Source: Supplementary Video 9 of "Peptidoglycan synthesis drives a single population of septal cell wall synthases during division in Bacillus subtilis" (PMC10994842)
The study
The authors image single molecules of PBP2B, a transpeptidase that helps build the division cross-wall (septum), in live bacteria, and test how its motion relates to cell wall synthesis and to treadmilling of the cytoskeletal protein FtsZ.

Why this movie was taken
It is an example from cells carrying FtsZ(G106S), a mutant that can divide but treadmills more slowly. One cell is held upright in an agarose micro-hole, so its division septum is viewed end-on, in one focal plane. Grey signal is HaloTag-PBP2B, sparsely labelled with JFX554 dye (250 pM) so that single molecules can be seen; GFP-FtsZ, used to find septa, is not shown. Rich medium, 30 °C, no drug. Single panel, 561 nm HiLO illumination, 500 ms exposure, one frame per second; the printed clock (min:s) runs from 00:00 to 02:28. Scale bar 1 µm.

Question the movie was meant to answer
How do individual PBP2B molecules behave at the septum over time when FtsZ treadmilling is impaired?

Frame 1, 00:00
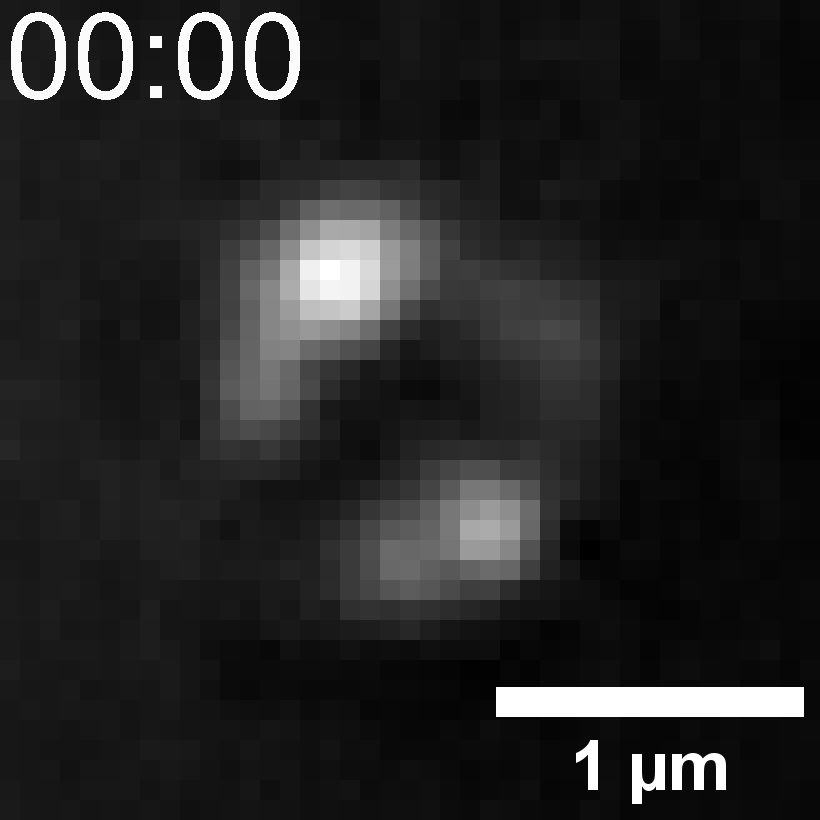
Bacillus subtilis divides by building a cross-wall inward from its envelope, and this cell is held upright so that the growing septum is seen end-on. PBP2B is anchored in the membrane with its transpeptidase domain outside, where it crosslinks new peptidoglycan strands, working with the glycan polymerase FtsW. On the cytoplasmic face, FtsZ filaments treadmill around the ring, adding subunits at one end and losing them at the other, and they organise the division machinery. FtsZ(G106S) treadmills more slowly, so the movie probes whether PBP2B's movement depends on that treadmilling or is powered by wall synthesis itself.

At the start, labelled PBP2B already sits around the division site. A strong focus with a dimmer flank lies on one side, a pair of foci lies roughly opposite, and a faint arc joins the circuit between them, leaving a dark middle. The circuit is about 1 µm across, close to a full cell width, so the septum has probably closed little. Because only a fraction of PBP2B carries dye, the gaps need not lack enzyme. The brightest focus may be several overlapping molecules, and the faint arc could be molecules that moved during the exposure or lie out of focus. One frame cannot show which molecules are moving.

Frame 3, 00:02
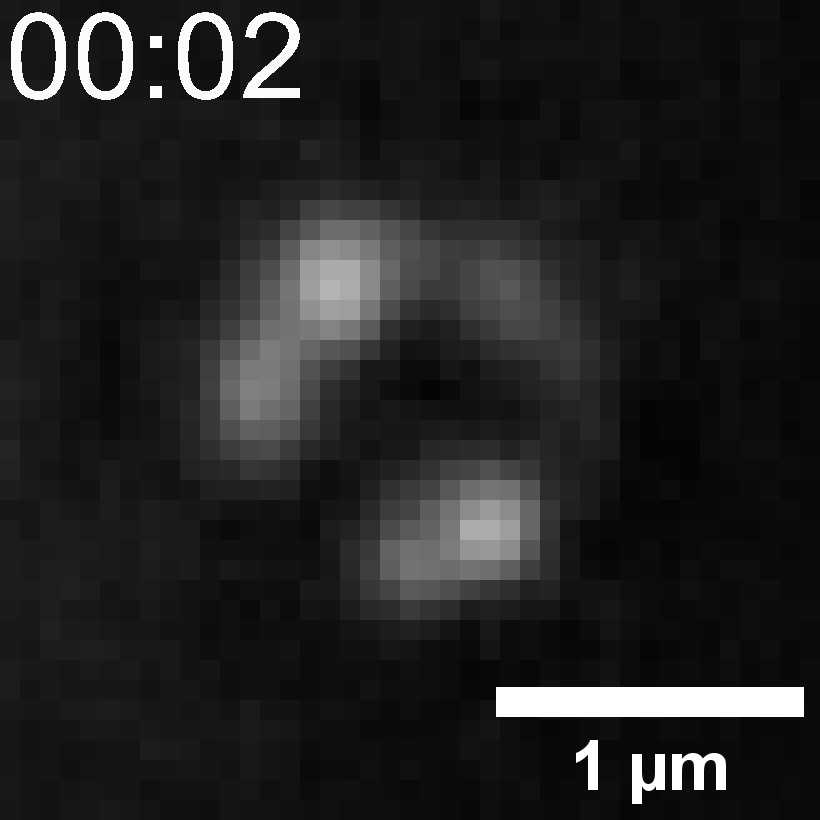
PBP2B stays held at the septum over these two seconds, mostly without resolvable travel. The pair of foci keeps its place on one side, and the strong focus opposite keeps its position while losing at least a third of its signal over two successive frames. A molecule diffusing freely in the membrane would probably have left or blurred, so these are likely bound in division complexes. They need not be stationary: septal synthases engaged in wall synthesis move slowly, at about 9 nm/s in E. coli [PMC9525312], which would shift a molecule by only about 20 nm here.

The dimming supports the idea that several labelled molecules overlapped in that focus. One or more dyes may have bleached, or a molecule may have unbound or left focus. Its flank now stands out as a separate focus, largely because its neighbour faded. The faint arc's brightest part now lies closer to the strong focus, but the signal is too weak to tell movement from molecules appearing and disappearing.

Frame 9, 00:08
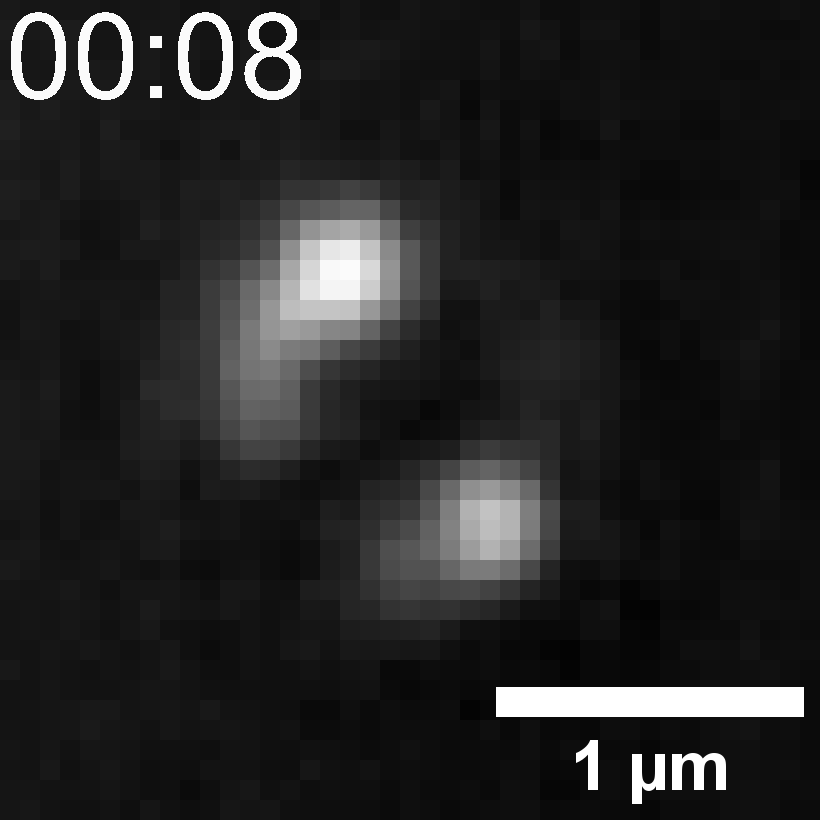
Most labelled PBP2B stays bound at the septum, but one molecule or small cluster wanders along it. The former flank of the strong focus, now the dimmer member of a pair with it, separates by some 150 to 200 nm along the circumference between 00:02 and about 00:04 or 00:05. That is above 50 nm/s, and the gap fills again from 00:06, so neither the speed nor the persistence fits steady synthesis-driven motion. A loosely held molecule moving out and back is likelier, although another may have entered between them.

The brighter member holds its place and gains strongly in signal at 00:07 and 00:08. Another labelled PBP2B has probably joined it, by movement along the septum or capture from the membrane, although a focus shift could contribute. The faint arc nearly vanishes in the same seconds, but no molecule can be followed across, so bleaching, unbinding or defocus remain possible. The focus on the opposite side barely moves while its flank dims, consistent with a more persistently bound population. Nothing here yet ties these changes to FtsZ treadmilling.

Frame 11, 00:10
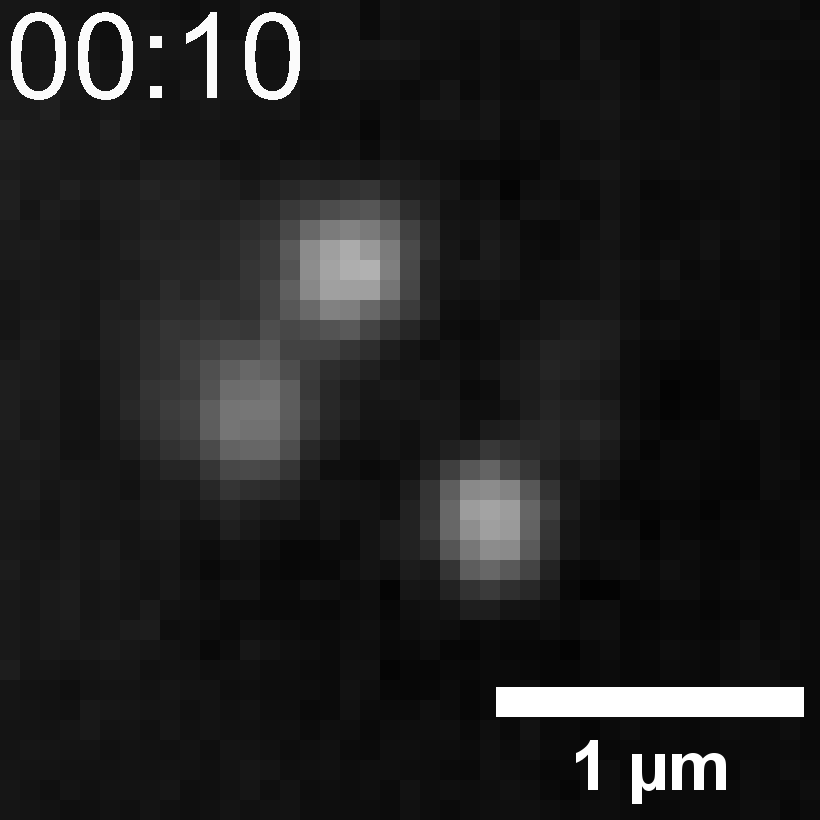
PBP2B is being lost from parts of the septum while three discrete foci stay bound. The bridge between the paired foci persists at 00:09 and has mostly gone by 00:10, when the brighter focus also loses much of its signal. Because both losses fall within one second, a single molecule could account for them, but two separate events, or a mobile molecule that has only stepped away, would look the same. A faint haze outside the dimmer focus could be released PBP2B diffusing in the membrane, or a molecule out of focus.

The dimmer focus stands clear of its neighbour again by 00:10, within about 100 nm of where it lay at 00:05. The earlier filling of the gap could therefore have been this molecule moving out and back, or a second one passing between. Opposite, the flank fades through 00:09 and vanishes by 00:10 without brightening its neighbour, arguing against simple merging. The brighter focus and the opposite one each shift by no more than about 25 nm, but two seconds is too short to exclude slow, synthesis-driven motion.

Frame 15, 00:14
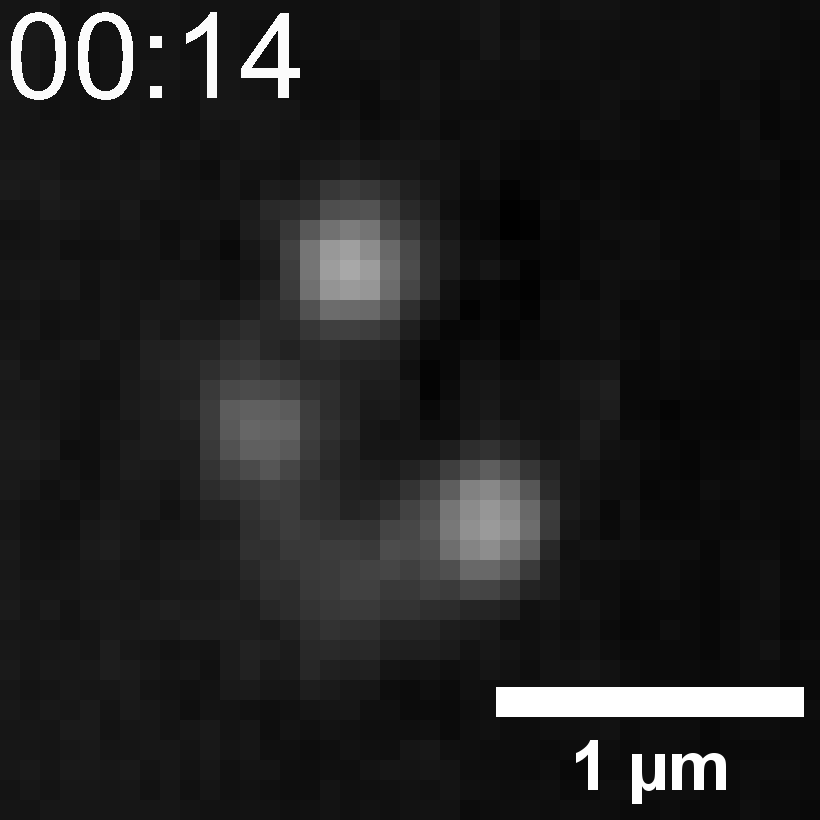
Two PBP2B behaviours now appear side by side: molecules held at the septum, and probably others moving rapidly through its membrane. The three bound foci stay near their places, so no directional track emerges over these four seconds. At 00:14, however, a diffuse arc follows the circumference between the dimmer member of the pair and the opposite focus, where only faint haze was present at 00:13. If one molecule spread this signal across more than half a micrometre during the 500 ms exposure, it moved far faster than synthesis-driven or treadmilling motion, implying membrane diffusion. Several molecules, or some out of focus, could look similar.

The brighter member of the pair regains signal at 00:11 as the bridge refills, then fades by 00:13. That fits a mobile molecule returning briefly to this side of the septum, or intensity fluctuation.

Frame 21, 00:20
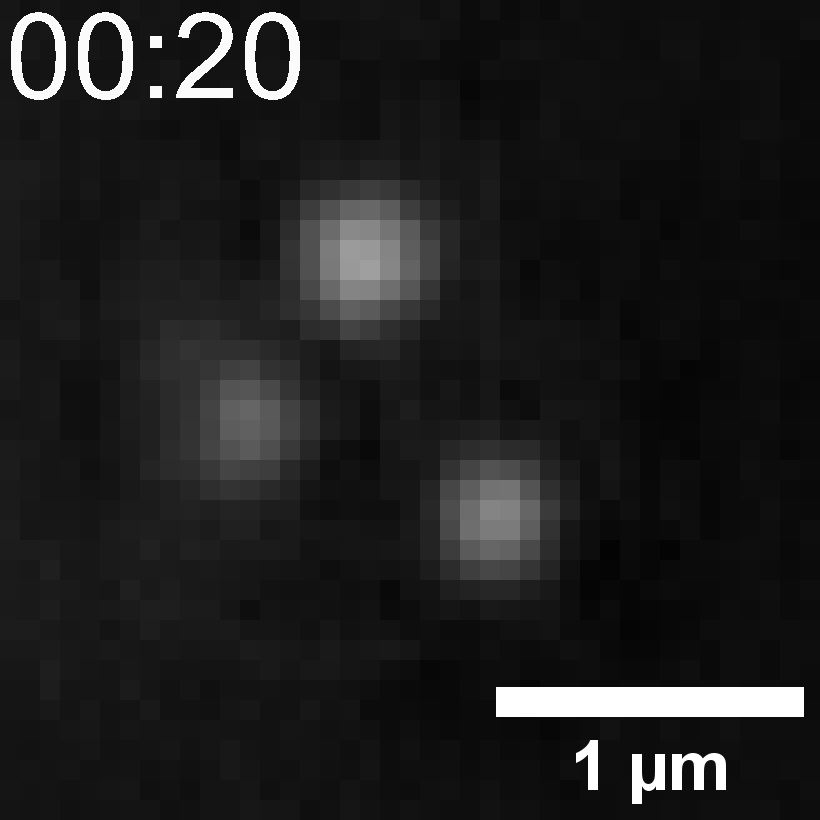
At least one bound PBP2B population is now creeping along the septum while the mobile signal clears. The brightest focus shifts about 50 nm in six seconds, roughly 6 to 8 nm/s, away from its dimmer partner. The opposite focus moves by a similar amount in the other rotational sense, though the arc beside it at 00:14 makes its start less certain, and the dimmer partner shows no comparable shift, so whole-cell drift is a poor explanation. The speed is near the 9 nm/s reported for synthases making wall in E. coli [PMC9525312]. Slow synthesis-driven motion fits, but with FtsZ unseen, transport by a slow filament cannot be excluded.

The diffuse arc is largely gone by 00:15 and faint or absent by 00:16. So brief a signal fits a molecule crossing the membrane without being captured, though bleaching or loss of focus would look the same. The dimmer member of the pair stretches along the circumference and strengthens at 00:17 to 00:18, with faint haze beside it, then is weaker and more compact by 00:20. Another PBP2B may have lingered there briefly without staying. The opposite focus dims modestly after 00:17.

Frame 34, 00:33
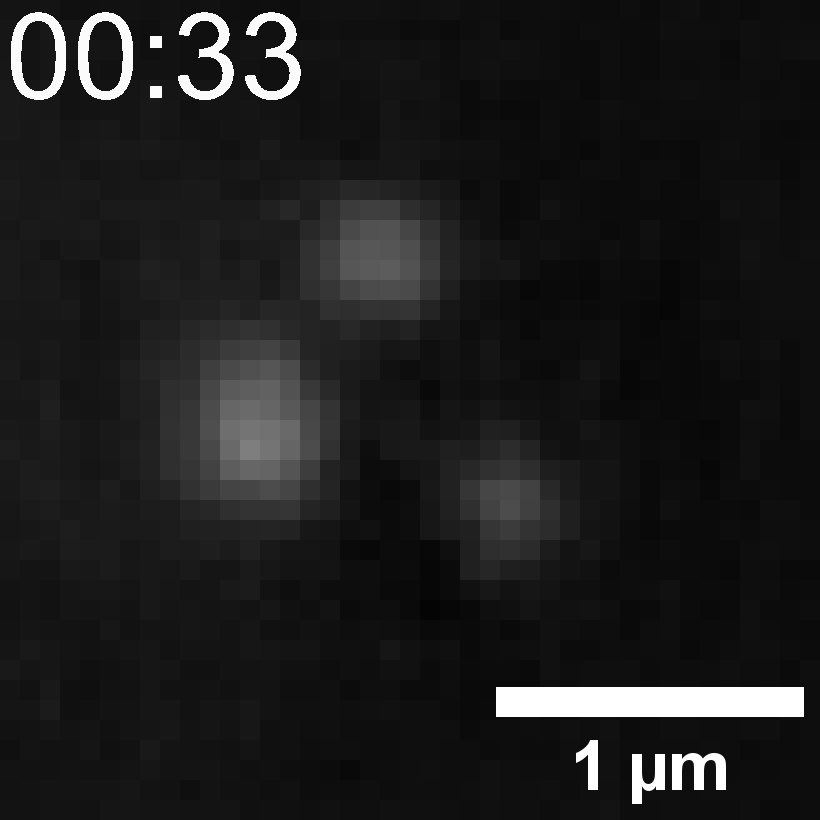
PBP2B occupies three septal sites, but labelled molecules are exchanged between or around them. At 00:29 the focus that was brightest at 00:20 flares after dimming. By 00:31 it has weakened, and signal bridges it to the originally dimmest focus, which is brighter and elongated along the circumference by 00:33. One reading is that a PBP2B molecule left the first site and was caught at the second, about 0.65 µm away. Covering that in roughly four seconds means about 160 nm/s, too fast for synthesis-driven motion or treadmilling, so it would be membrane diffusion. Independent loss and arrival of two molecules would look similar.

The focus opposite this pair drops to about half its signal between 00:26 and 00:28 and does not recover, probably a bleached or unbound molecule leaving another bound. Through that drop it keeps creeping, about 55 nm in 13 s or 4 nm/s, along the wall away from the second site. The same pace before and after the loss suggests that the molecules there travel together or on one slow track. The first site's flare and dimming blur its position, so its own advance is uncertain here. Slow processive PBP2B is now better supported than a simple pause.

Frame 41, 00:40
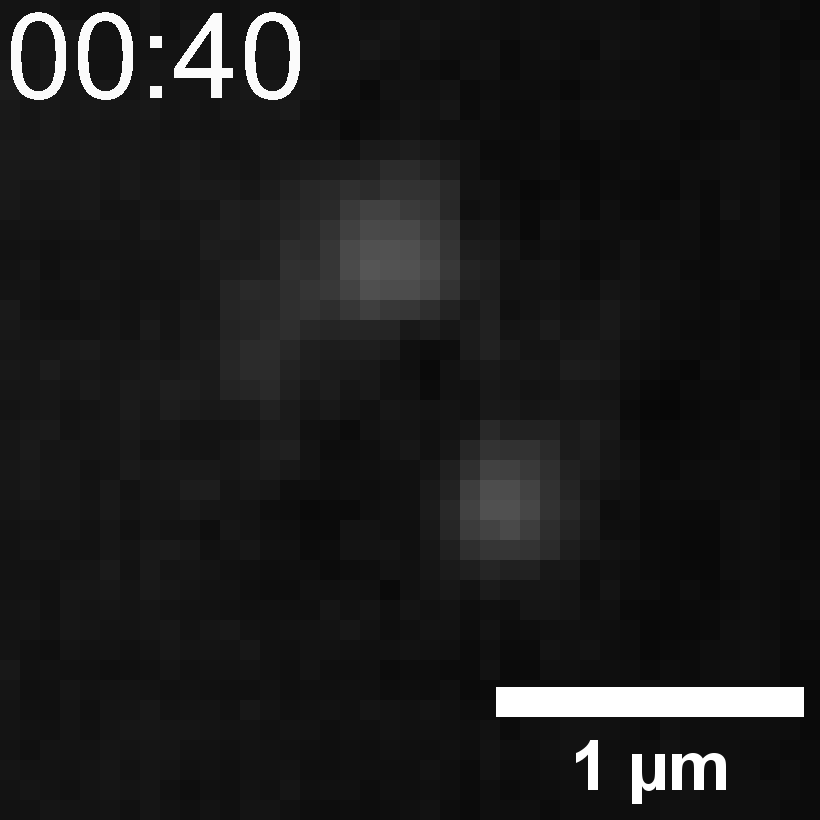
One of the three septal sites empties, at least for the moment, as its PBP2B seems to become mobile. The site that had gained signal by 00:33 stays bright until 00:36, is elongated along the circumference toward the neighbour I had proposed as its donor at 00:38, then falls sharply at 00:39 and is essentially gone at 00:40. Two successive drops suggest at least two labelled molecules were there, lost by bleaching or unbinding.

At 00:40 a faint streak runs from near the lost site toward that neighbour, which dimmed until 00:36 and has since partly recovered. A released PBP2B may be diffusing through the membrane; a shift of some 200 nm in about a second is too fast for synthesis-driven motion. The neighbour's gain is smaller than the loss and began before the streak, so direct transfer cannot account for all of it.

The neighbour itself advances about 30 nm in seven seconds, continuing the slow shift seen before 00:20, while the remaining site hardly moves in this span. The emptied site gives no clear processive track before its loss.

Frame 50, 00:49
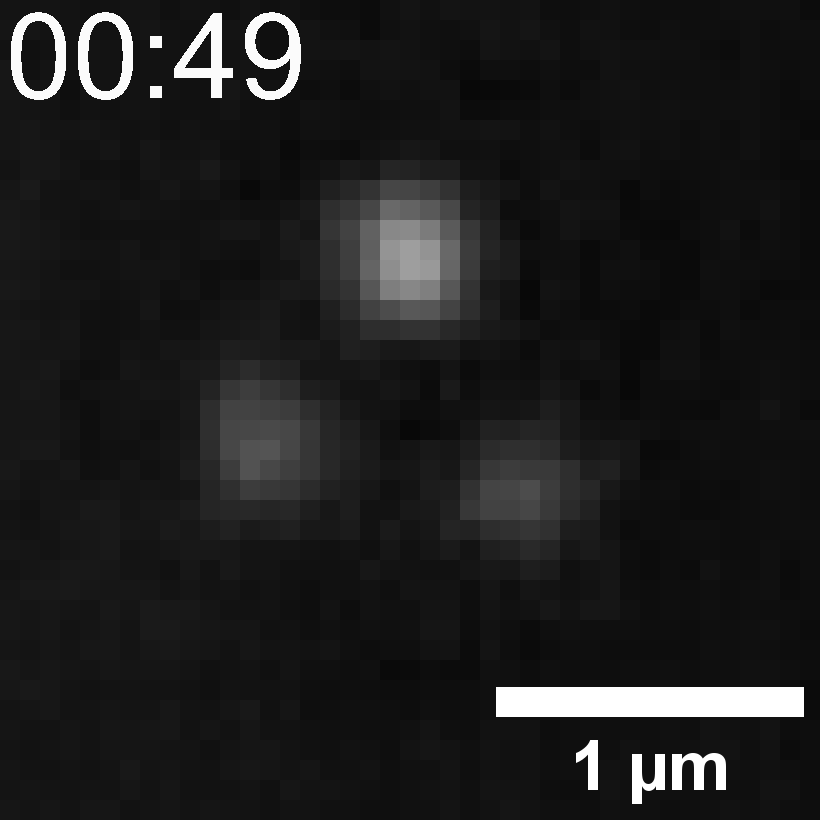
PBP2B returns to the third septal site within two seconds of its disappearance, while two other populations travel slowly along the wall. A focus has formed near the old position by 00:42, is compact by 00:43, and then holds to within some 70 nm through 00:49. The streak at 00:40 may have been a mobile PBP2B that was then caught there. A new arrival from the membrane, or the original molecule returning after a dark or out-of-focus spell, would look the same. Recapture so near the old position hints at a lasting division complex, though one case is weak evidence.

The former donor site advances about 75 nm in nine seconds, roughly 8 nm/s, at a steady dim signal much like that left at the remaining site after it lost half its label. This is probably one molecule or a few moving processively. The remaining site moves the opposite way round the septum at about 5 nm/s, although it broadens from 00:46. Slow synthesis could drive both, in opposite directions. At 00:49 the former donor site roughly doubles in signal, suggesting another labelled molecule joined it.

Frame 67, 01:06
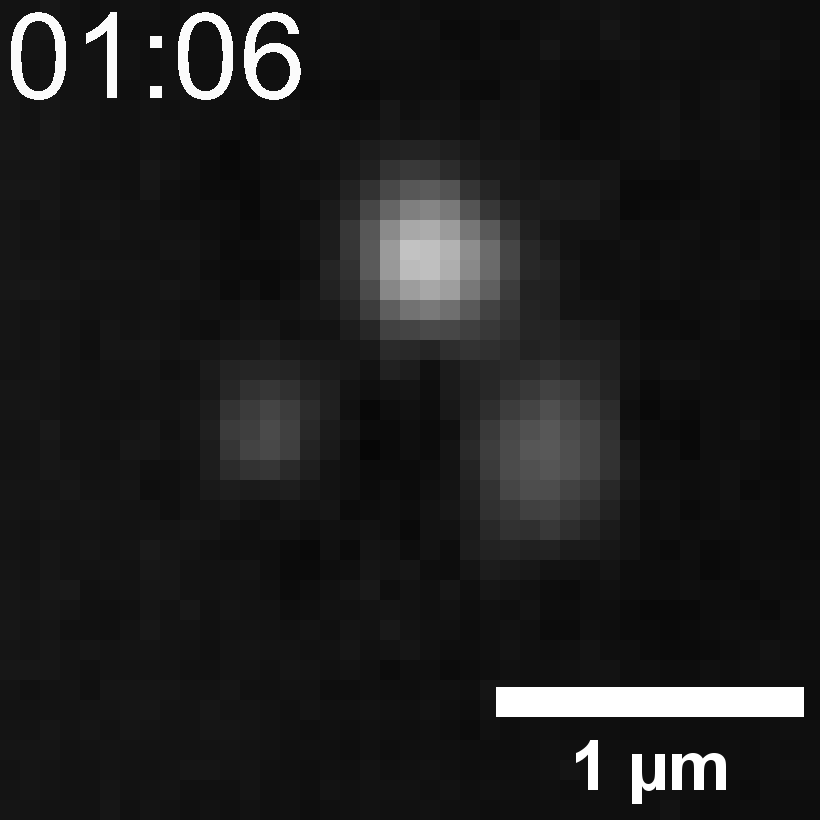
PBP2B at two septal sites continues to creep along the wall, the two converging. The site that was dimmest at 00:49 shifts along the circumference toward the brightest one, about 160 nm in 17 s, or about 10 nm/s, while the brightest moves about 75 nm toward it, or about 4 nm/s. The third site shows no comparable shift, so drift of the cell cannot explain movement in opposite directions round one ring. Slow synthesis-driven motion is the likeliest reading. Part of the faster shift may be apparent, because that site is elongated by 01:03 and broad by 01:06, as if another PBP2B had joined its leading side. Nothing here links either track to treadmilling, since FtsZ is not shown.

At 00:52 a faint arc joins the two dimmer sites and is gone by 00:55, again fitting a PBP2B diffusing through the membrane without being captured. The brightest site keeps its gain from 00:49 and is brighter still at 01:06, so the added molecule probably stayed bound. The third site dims after 00:55, by bleaching, unbinding or defocus.

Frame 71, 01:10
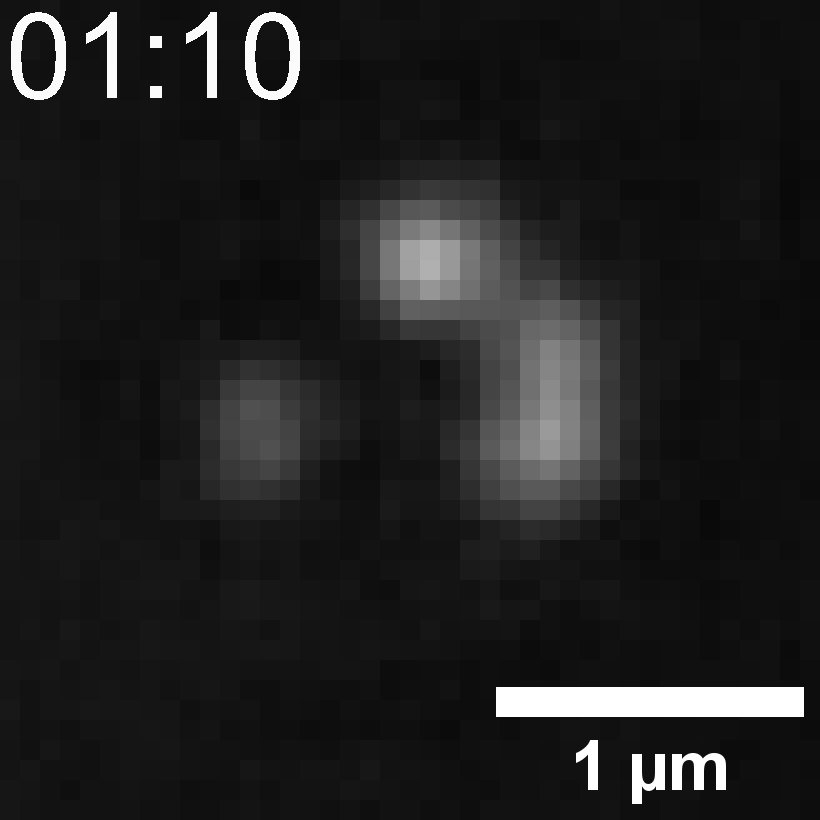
A second labelled PBP2B has probably become resolvable beside the site that was creeping toward the brightest one. From 01:08 that site brightens and extends along the septum toward the brightest site, and by 01:10 its signal has a trailing peak and a leading one roughly 250 nm apart. At about 10 nm/s the trailing molecule would have gone only some 40 nm in these four seconds, so this episode neither confirms nor refutes the slower creep.

The leading edge advances close to 200 nm between 01:07 and 01:10, roughly 60 nm/s if one molecule moved. That is faster than expected for synthesis-driven motion, and so short a stretch fits hopping or capture from the membrane equally well.

The brightest site dims modestly and narrows from 01:06 while faint signal fills the gap from 01:08, so it could be the source. Yet the new signal grows outward from the receiving side, and no molecule can be followed across. The third site stays put, as before.

